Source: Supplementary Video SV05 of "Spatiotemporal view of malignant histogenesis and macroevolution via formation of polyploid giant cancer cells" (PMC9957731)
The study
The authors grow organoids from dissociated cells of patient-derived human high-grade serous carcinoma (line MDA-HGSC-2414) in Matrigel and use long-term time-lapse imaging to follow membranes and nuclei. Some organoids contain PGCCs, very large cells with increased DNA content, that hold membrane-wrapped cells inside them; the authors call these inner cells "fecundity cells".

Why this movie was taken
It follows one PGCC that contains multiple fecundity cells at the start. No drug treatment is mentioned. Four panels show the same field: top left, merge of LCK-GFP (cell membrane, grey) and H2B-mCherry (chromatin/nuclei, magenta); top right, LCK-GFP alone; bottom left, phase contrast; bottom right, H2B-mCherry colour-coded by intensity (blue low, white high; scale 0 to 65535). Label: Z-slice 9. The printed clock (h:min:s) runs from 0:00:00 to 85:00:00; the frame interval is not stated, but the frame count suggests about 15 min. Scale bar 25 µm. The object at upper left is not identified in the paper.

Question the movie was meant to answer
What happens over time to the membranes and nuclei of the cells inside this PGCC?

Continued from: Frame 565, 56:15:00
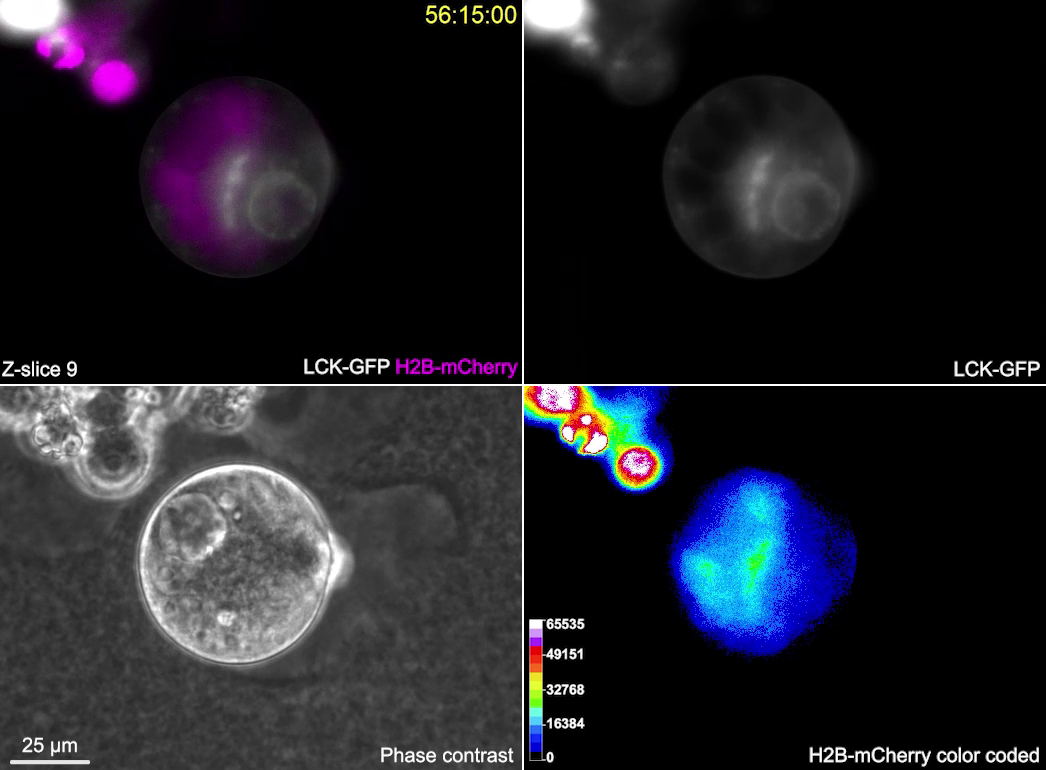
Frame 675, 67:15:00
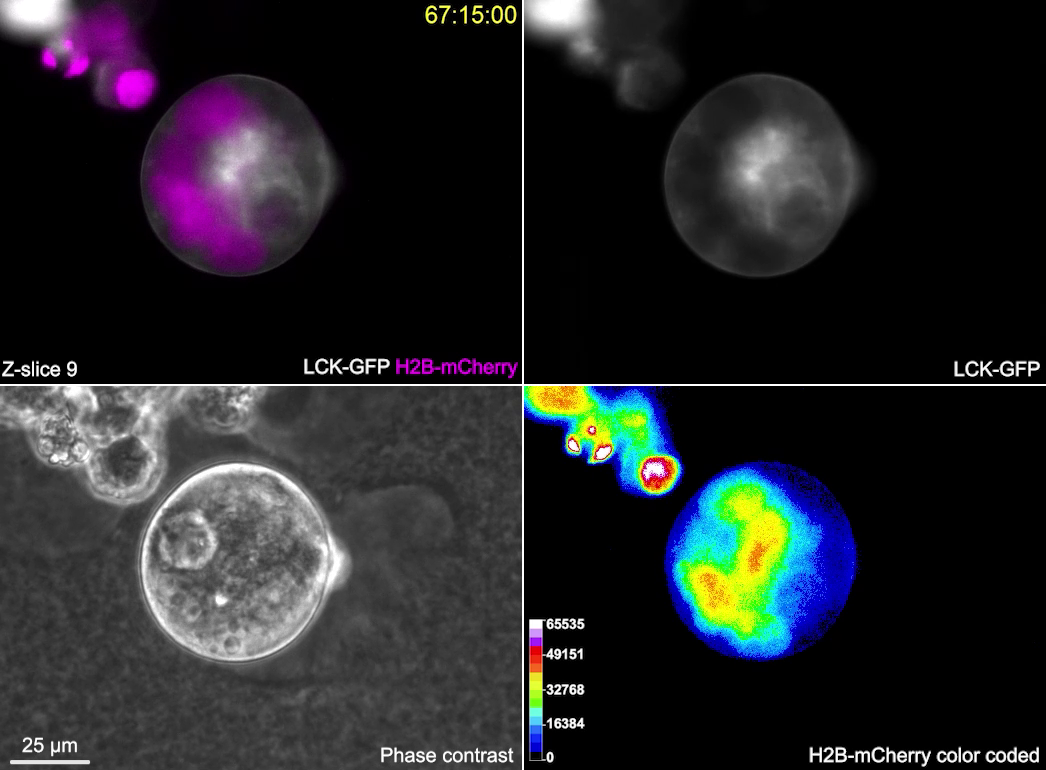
The giant cell is either making more of both reporters or bringing deeper chromatin and membrane toward this plane, while its enclosed cells show no recovery. H2B-mCherry roughly doubles, into a central band and several broad lobes, and LCK-GFP brightens by about half as its aligned spots merge into a diffuse cloud. The outer rim stays sharp and the neighbour's largest H2B mass dims, so a general focus or gain change is unlikely.

Spill-over or lysosomal signal may fit the band, but not the lobes, which lie in LCK-poor areas; these are more probably the giant cell's own large or lobed nuclei, blurred by depth. DNA replication cannot be inferred.

The compartment where the clustered fecundity cells died shrinks from about 22 to 18 µm around its granular remains, losing roughly 30% of its visible area, consistent with digestion. The ringed compartment beside the protrusion persists as a dim hollow, about 20 µm wide at 65:00, with a blurrier LCK-GFP edge. No division or release is visible. The neighbour's intact nucleus shifts several micrometres toward the giant cell without contact.

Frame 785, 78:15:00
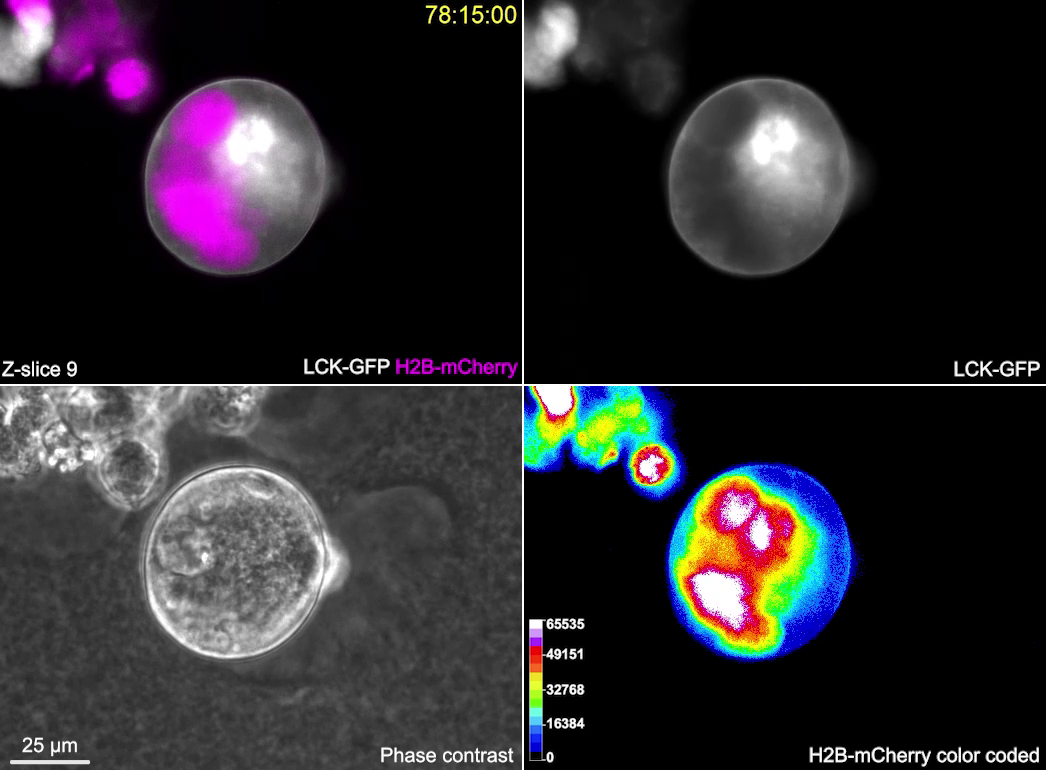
The giant cell appears to be clearing its inner compartments while its own nuclei and reporters become more prominent. The compartment where the clustered fecundity cells died turns angular by about 71:00, then shrinks around irregular remains, as expected if digestion and fluid loss are emptying it. Beside the protrusion, the membrane ring fades after about 74:45 into diffuse LCK-GFP, through breakdown or loss of focus. The giant cell narrows by roughly 3%, mostly after 74:00, perhaps partly from lost vacuole fluid.

H2B-mCherry climbs steadily to the top of the display scale. Its two main lobes fill LCK-poor areas, strengthening the reading that they are the giant cell's own nuclei; the third peak overlaps the LCK-GFP cluster and may include spill-over. That cluster condenses beside the nuclei, probably as Golgi, endosomes or recycled membrane. The outer rim also nearly doubles in LCK-GFP brightness while the neighbour's intact nucleus stays at about the same H2B level, favouring increased reporter expression, though nuclei nearing this plane may contribute. This does not show DNA replication; no division or release is visible.

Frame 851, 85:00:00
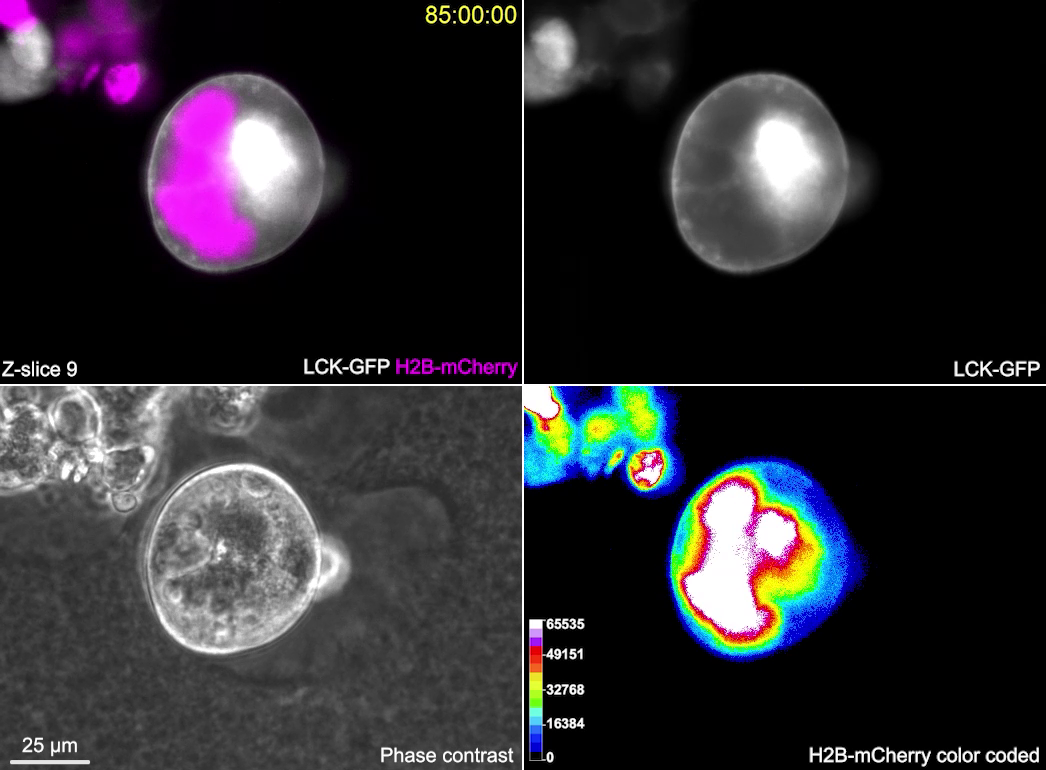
The giant cell ends the movie intact, with its own nuclei and internal membrane pool dominating and no fecundity cell released. H2B-mCherry keeps rising steadily until its lobes join into one area at the display limit; saturation hides any boundaries, so this shows neither nuclear fusion nor DNA replication. Faint LCK-GFP strands cross the LCK-poor region, one running between the two main lobes. They are probably thin cytoplasm or membrane folds between lobes, but they keep open that some lobes are separate wrapped cells.

The LCK-GFP cluster brightens and compacts against the nuclei. Small puncta along the nearby cortex become brighter and more numerous from about 80:00, probably as endocytic or recycling vesicles. The cell flattens on one side, tapers toward the protrusion and narrows a little further, so its cortex is probably changing tension or it is losing fluid. Granular remains persist in the shrunken, now roughly triangular compartment, consistent with unfinished digestion.

In the neighbour, the last intact-looking cell shrinks and extends a blunt bleb at about 81:15, and by the end a small round vesicle lies beside it. Its nucleus becomes more patchy and angular, suggesting stress or early death.

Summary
A polyploid giant cancer cell can enclose smaller cells inside its own membrane, where they may persist, divide, fuse, escape or die. At 0:00 this one holds roughly eight or more nuclei, some ringed by LCK-GFP. These fecundity cells circulate within the intact host through about 24:00, at times in clear, vacuole-like spaces (6:00 to 7:00, 10:45). Three clustered cells then fail one by one. Two lose H2B quickly around 30:00 to 31:15; one of them hollows into a patchy ring, and a third condenses into clumps. Their bodies end up in one shared compartment, where the first breaks down by 41:00. The last two lose H2B within 15 minutes each, at about 44:00 and 45:00, while their remains stay in view. That compartment shrinks from about 25 µm at 45:30 to 18 µm at 67:15, suggesting digestion. A membrane-ringed compartment beside the protrusion stays visible for most of the movie, then fades after about 74:45. Across the whole cell both reporters fall until about 47:00 to 49:00, H2B-mCherry to a third of its starting level, then rise together. H2B fills broad, LCK-poor lobes, probably the host's own nuclei, and saturates by the end; LCK-GFP gathers into a compact cluster beside them. The outer membrane stays continuous through 85:00, with no visible release or clear mitosis.

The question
The movie answers partly. Distinct inner membranes and small nuclei are progressively lost, while the host survives with a large lobed chromatin region. For the three clustered cells, death inside the host with merging of their spaces and digestion is the best reading, because chromatin vanished while the bodies stayed in focus (30:00 to 47:00). For the others, the fate is unresolved. Their membranes could have dissolved and their nuclei joined the host's, which would also leave one large chromatin mass. LCK-poor areas already exist at 15:15, but their H2B is only modestly above the surroundings, so they do not prove that the host's nuclei were there throughout. I saw no nuclei merging. One focal plane and final saturation prevent a firm choice.

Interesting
1. H2B-mCherry and LCK-GFP turn from falling to rising within a few hours of the clustered cells' death. H2B then climbs about sixfold and LCK-GFP about threefold on the display. The host may be recovering and making more reporter, perhaps using digested material, or deeper nuclei may be approaching this plane. Confidence in the rise is high, in its cause low. Full z-stacks, unsaturated imaging, a DNA dye and EdU would separate expression, focus and replication.

2. LCK-GFP goes from scattered spots to an aligned band (56:15) to one compact cluster beside the nuclei (85:00), with puncta along the cortex. Membrane from inner cells could be recycled through endosomes or Golgi. Confidence is moderate for gathering, low for source. Golgi, Rab11 and LAMP1 markers, with fecundity cells labelled differently from the host, would test this.

3. Abrupt chromatin loss followed by a shrinking compartment resembles entotic death, in which vacuole pH drops as the inner cell dies and the vacuole clears the remains like a large lysosome [PMC7822940]. Confidence is moderate. A pH reporter, LC3 imaging, caspase reporters and bafilomycin, which blocks lysosomal acidification, would test it.

